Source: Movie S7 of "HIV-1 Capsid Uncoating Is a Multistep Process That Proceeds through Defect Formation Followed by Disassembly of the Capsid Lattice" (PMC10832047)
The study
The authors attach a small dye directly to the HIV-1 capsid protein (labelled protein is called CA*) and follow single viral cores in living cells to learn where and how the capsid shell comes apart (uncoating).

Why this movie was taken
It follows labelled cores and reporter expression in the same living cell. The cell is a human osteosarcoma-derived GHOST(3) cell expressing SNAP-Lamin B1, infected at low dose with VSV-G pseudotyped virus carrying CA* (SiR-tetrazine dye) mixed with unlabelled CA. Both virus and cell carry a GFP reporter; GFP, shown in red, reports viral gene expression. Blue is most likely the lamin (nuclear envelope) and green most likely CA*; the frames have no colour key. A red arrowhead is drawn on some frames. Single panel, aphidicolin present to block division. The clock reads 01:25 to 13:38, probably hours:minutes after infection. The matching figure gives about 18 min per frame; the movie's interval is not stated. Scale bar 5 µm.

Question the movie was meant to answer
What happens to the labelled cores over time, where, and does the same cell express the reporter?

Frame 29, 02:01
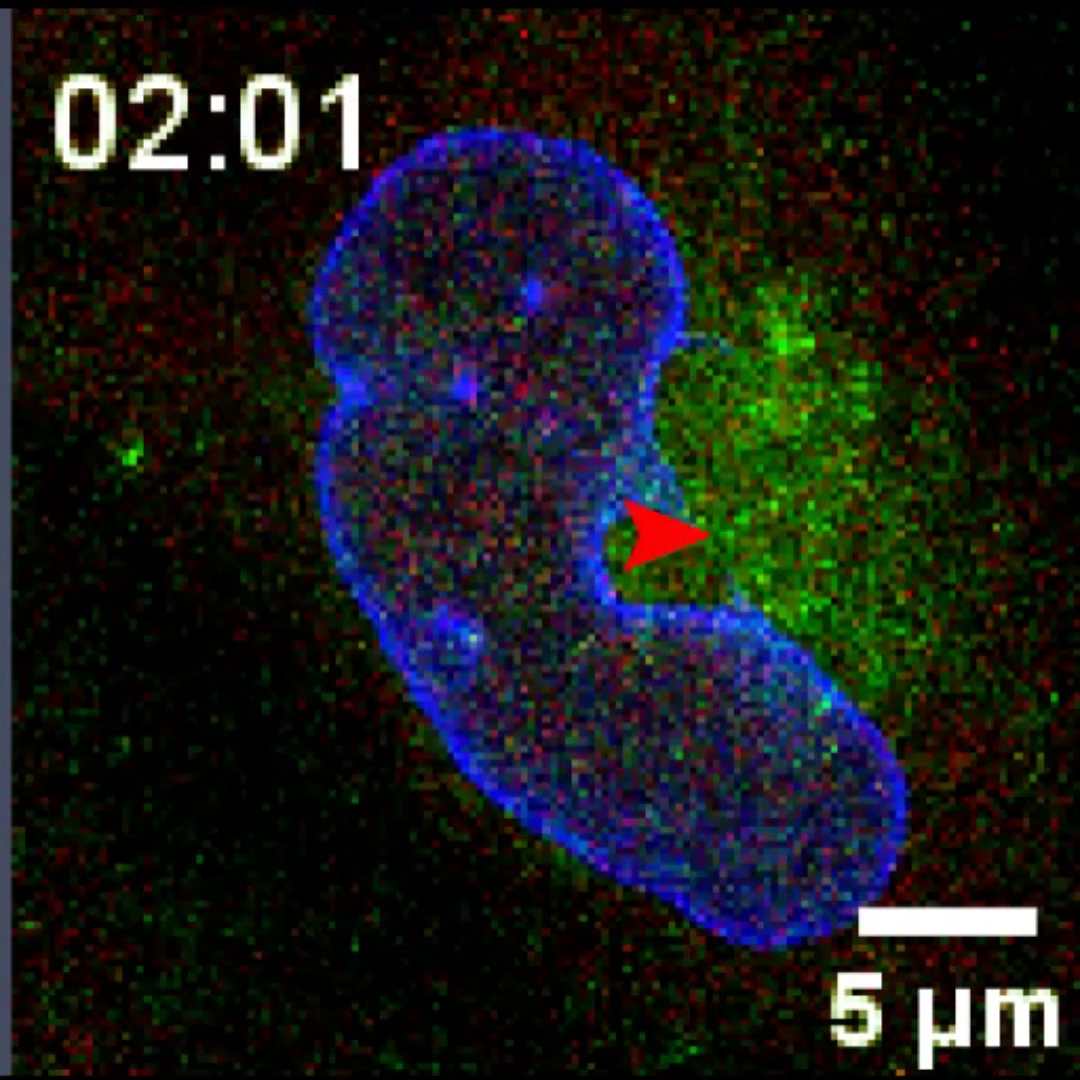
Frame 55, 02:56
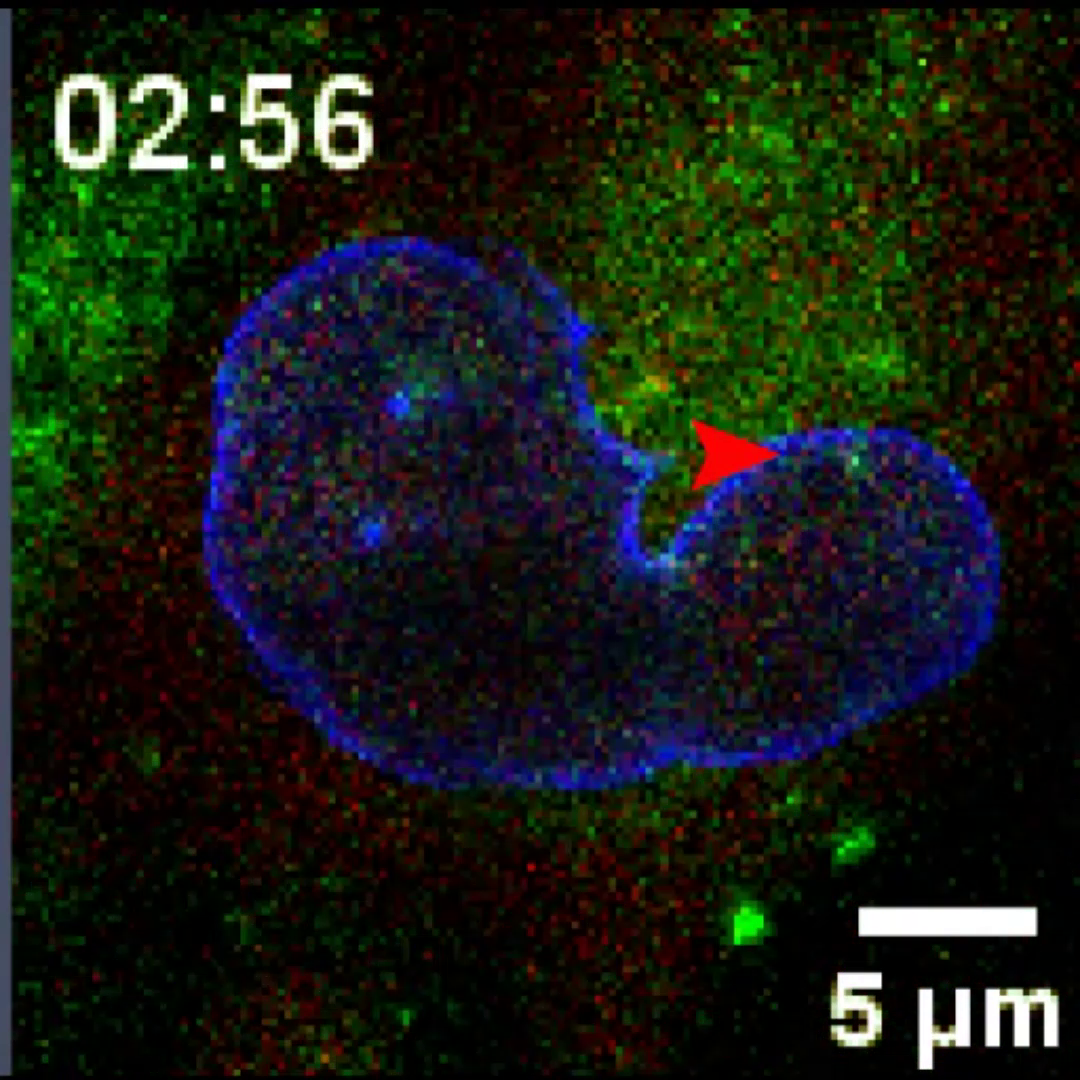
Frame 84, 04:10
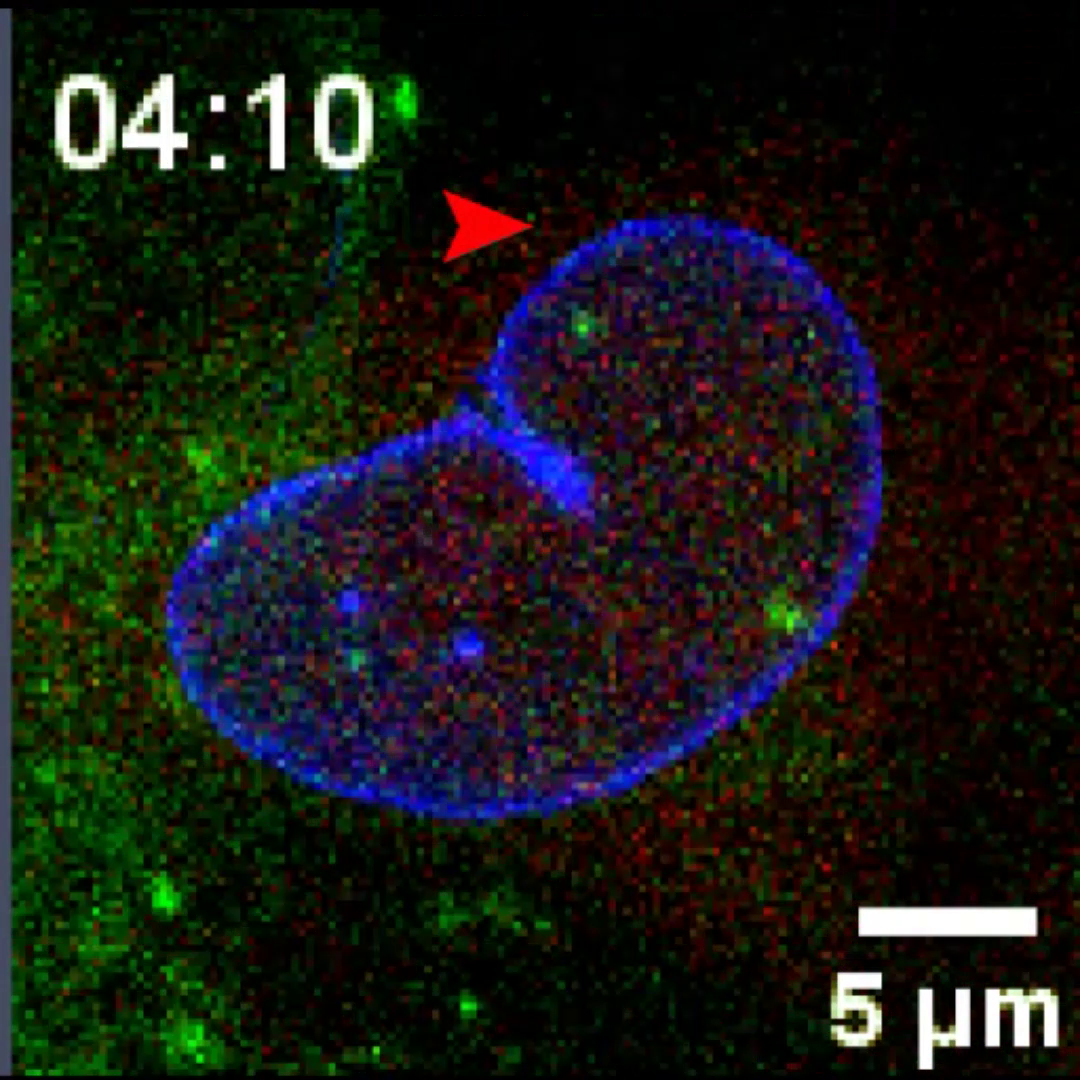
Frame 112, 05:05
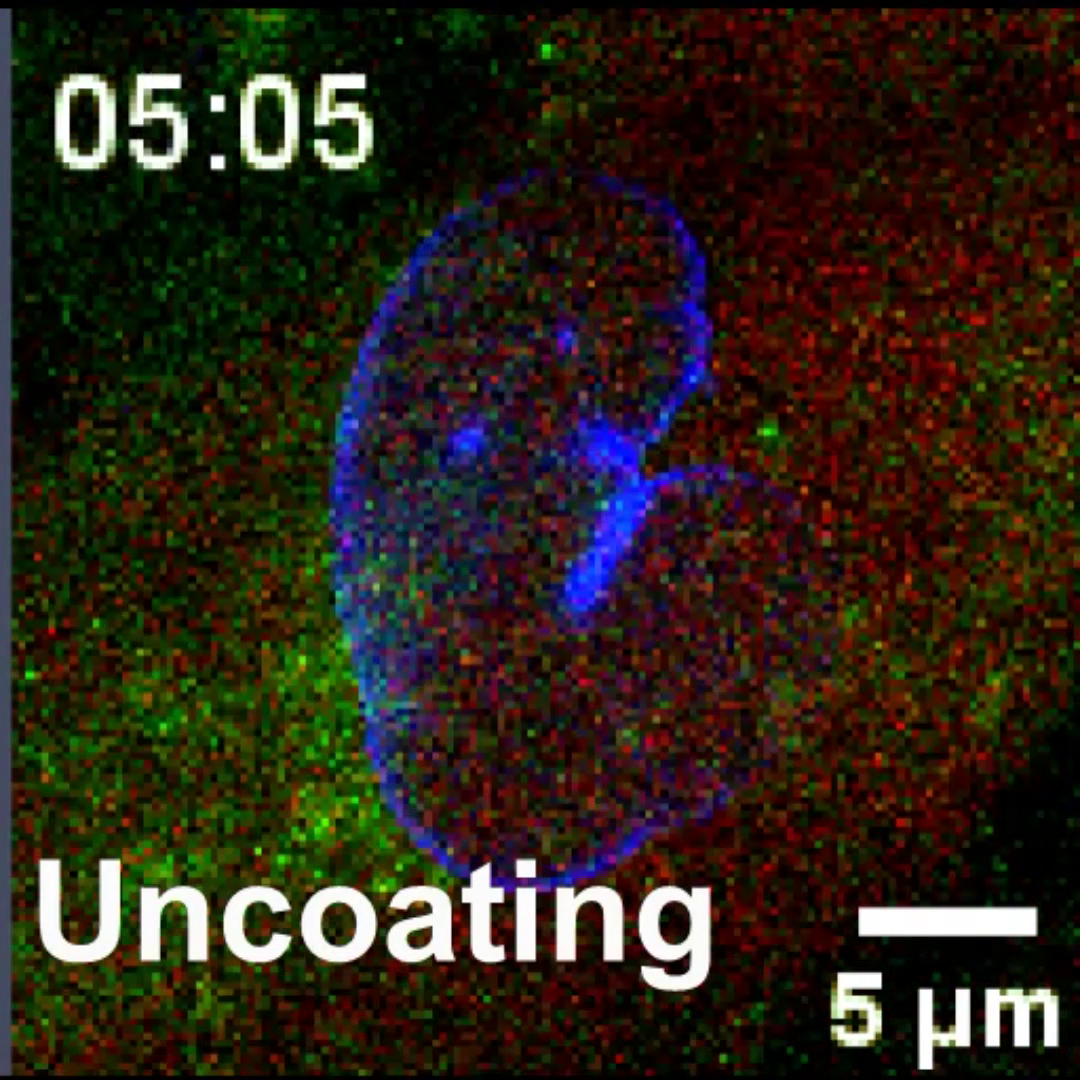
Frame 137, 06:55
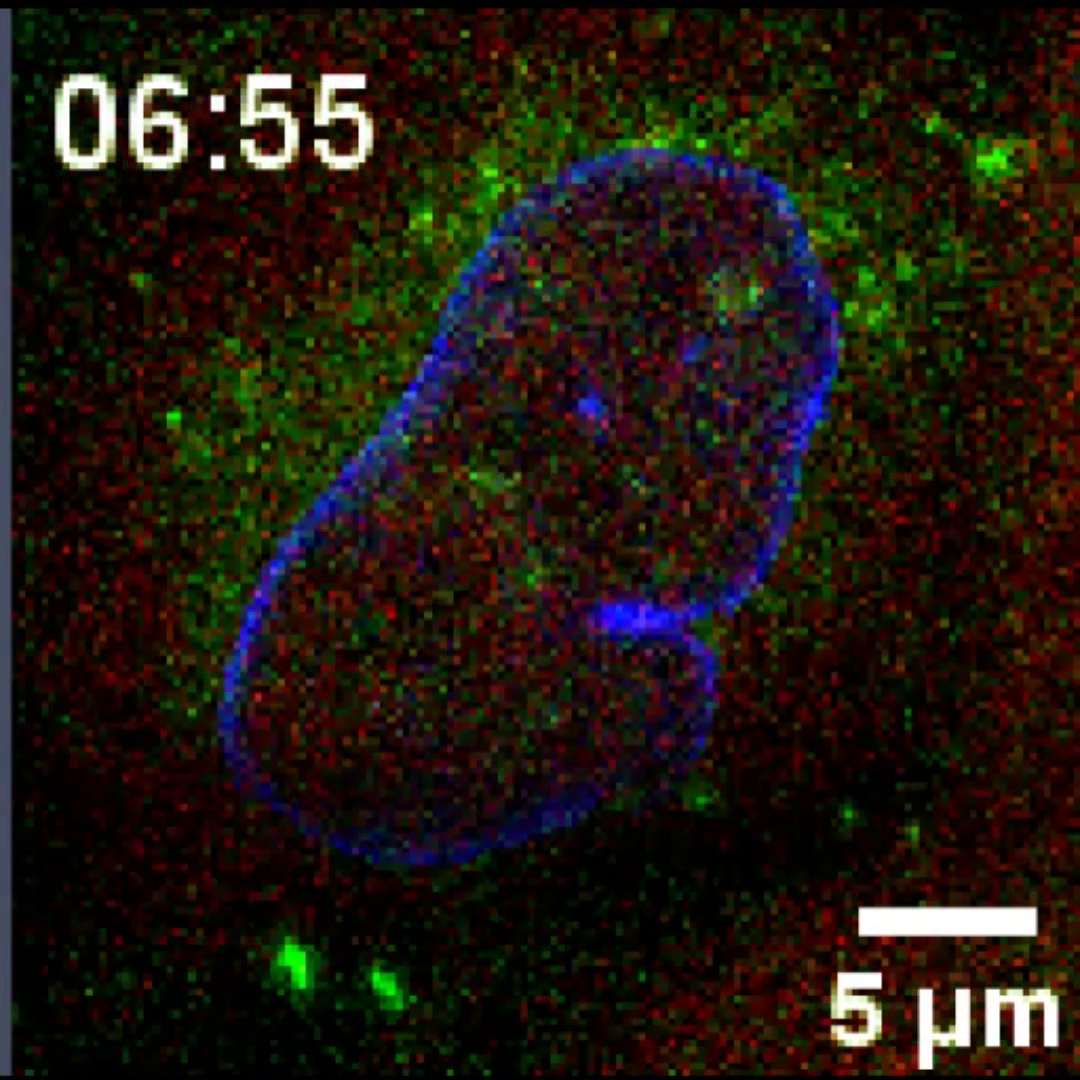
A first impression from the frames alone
The CA* spot lies back near the envelope just before its signal is lost. Seen: the spot is about 1.5 µm inside the rim at 04:10 but only about 0.3 to 0.5 µm from it at 04:28, and at 04:46 only weak, diffuse CA* signal lies along that rim. Possible readings: the core returned to peripheral chromatin before opening; freed CA* was briefly held at the envelope; nuclear tilt changed the projected distance; or the 04:28 spot is a different core. If it is different, the last secure sighting of the tracked core is 04:10. Uncoating at the nuclear edge would differ from the deep, speckle-associated location reported in other work.

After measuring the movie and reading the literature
Viral core appears nearer nuclear rim before fading
In one cell, a labelled HIV core looks closer to the edge of the nucleus in its last sharp image before the signal fades, but the nucleus turns and changes shape in the same step, so this flat picture cannot show whether the core really moved to the edge.

The cause cannot be tested in this movie: it is a projection, and the three-dimensional distance from core to lamina is not available. What follows concerns 1 core in 1 cell, with 1 image near the rim.

The reader noticed that the followed HIV core, which had been drifting deeper into the nucleus, sits near the rim in its last sharp image. The pixels bear this out. Measured to the middle of the lamin line, it goes from the rim at 01:25 to 1.60 µm inside at 04:10, then is 0.38 µm away at 04:28; both spots are far above random sites. At 04:46 only a broad patch remains on that rim.

Between the two images the lobe holding the core turns by about 62 degrees and changes shape. Overlaying the lobe puts the earlier core 1.28 µm from the later spot, mostly in depth. This favours the same core, but weakly: the same fit missed by 1.07 µm in the previous step. Two lamin foci changed their own rim distance by 1.20 and 0.58 µm in the same step, so such changes can arise without a core travelling. Against a simple tilt, in-plane rotation alone does not explain the drop, and the foci kept their spacing and their distance from the spot. Local reshaping or choice of planes, and true ordinary movement, both remain. The authors projected selected planes and tracked by hand because these nuclei rotate.

The 04:46 patch is real but not clean. Its summed green is no lower than the spot's, red is also raised, and it lies about 1.1 µm along the rim from the expected place. Haze or defocus explains it at least as well as capsid protein held at the rim.

The paper plots this core's fading. Its lamin trace is zero near 4.5 h with a small blip near 4.2 h, which does not support contact at 04:28, though figure and movie clocks seem to differ by one interval. Rim distance is not reported in the passages read. Movie S4 shows no return (0 of 1 drug-free); under PF74, S5 shows a fading core near a reshaping rim.

Published 3D tracking puts nuclear HIV complexes on average 1.4 µm, and at most about 2.1 µm, from the envelope. Both positions are therefore ordinary, and a shallow site does not conflict with speckle uncoating. My reading: a true measurement with an ordinary likely cause, low in interest. A 3D track with lamina and speckle markers would decide.

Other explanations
1) Ordinary movement in the peripheral shell, about 35%. For: published nuclear complexes average 1.4±0.4 µm and reach at most 2.1±0.6 µm from the envelope (PMC5578721), so 1.6 and 0.4 µm are both plausible. Against: abrupt after hours of inward drift. 2) A specific return before opening, about 7%. For: S5 resembles it (PF74). Against: S4 shows no return (0 of 1 drug-free); one time point; the paper's lamin trace is zero near 4.47 h and has its blip near 4.17 h. 3) A different core at 04:28, about 8%. For: a second green focus was in the nucleus at 04:10 (790,619), and the fit error is about 1 µm. Against: by hand estimate that focus would rotate to the far side of the lobe; the tracked core falls 1.28 µm from the spot. 4) For the 04:46 patch only: CA* held at the rim, defocus, or cytoplasmic haze; undropped green and raised red do not favour held CA*. 5) Loss not complete: a green spot lies just outside the faded lobe rim at 05:05 (768,431; image); cytoplasmic particle or the core is not resolved. Remaining weight about 5%.

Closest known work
Nearest, PMC5578721 (opened, passages): after import HIV complexes stay near the periphery, average penetration 1.4±0.4 µm, maximum 2.1±0.6 µm, by 3D tracking with nuclear movement correction. Same: the range of distances. Differs: A3F and IN labels; no CA loss at a return to the rim in the passages read. PMC13223229 (opened, passages): natural uncoating mostly in speckles; proviruses about 1.3 µm from the nuclear edge, N74D about 0.9 µm. Same: single-core uncoating. Differs: speckle marker, other cells. A shallow position does not contradict speckle uncoating. PMC8169111, PMC7360574, PMC12811339 were seen in search only. Left as new: one projected inward-then-rim sequence in one core, cause unknown.

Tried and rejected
Whole-nucleus rigid registration from 04:10 to 04:28 failed (residual 1.13 µm, rotation stuck near 3 degrees), so only the lobe fit is used; it has about 0.4-1.1 µm error in the preceding steps. Automatic nuclear area failed because the outline had gaps. Rim distances for S4 frame 71 and S5 frames 8 and 10 were rejected because the rim was not traced there. My first guess for the 04:46 spot, 2.34 µm inside, was near noise (1.5% of random sites as bright) and was dropped. The 04:10 null in a check is inflated by the second focus (SD 34.2) and is not used.

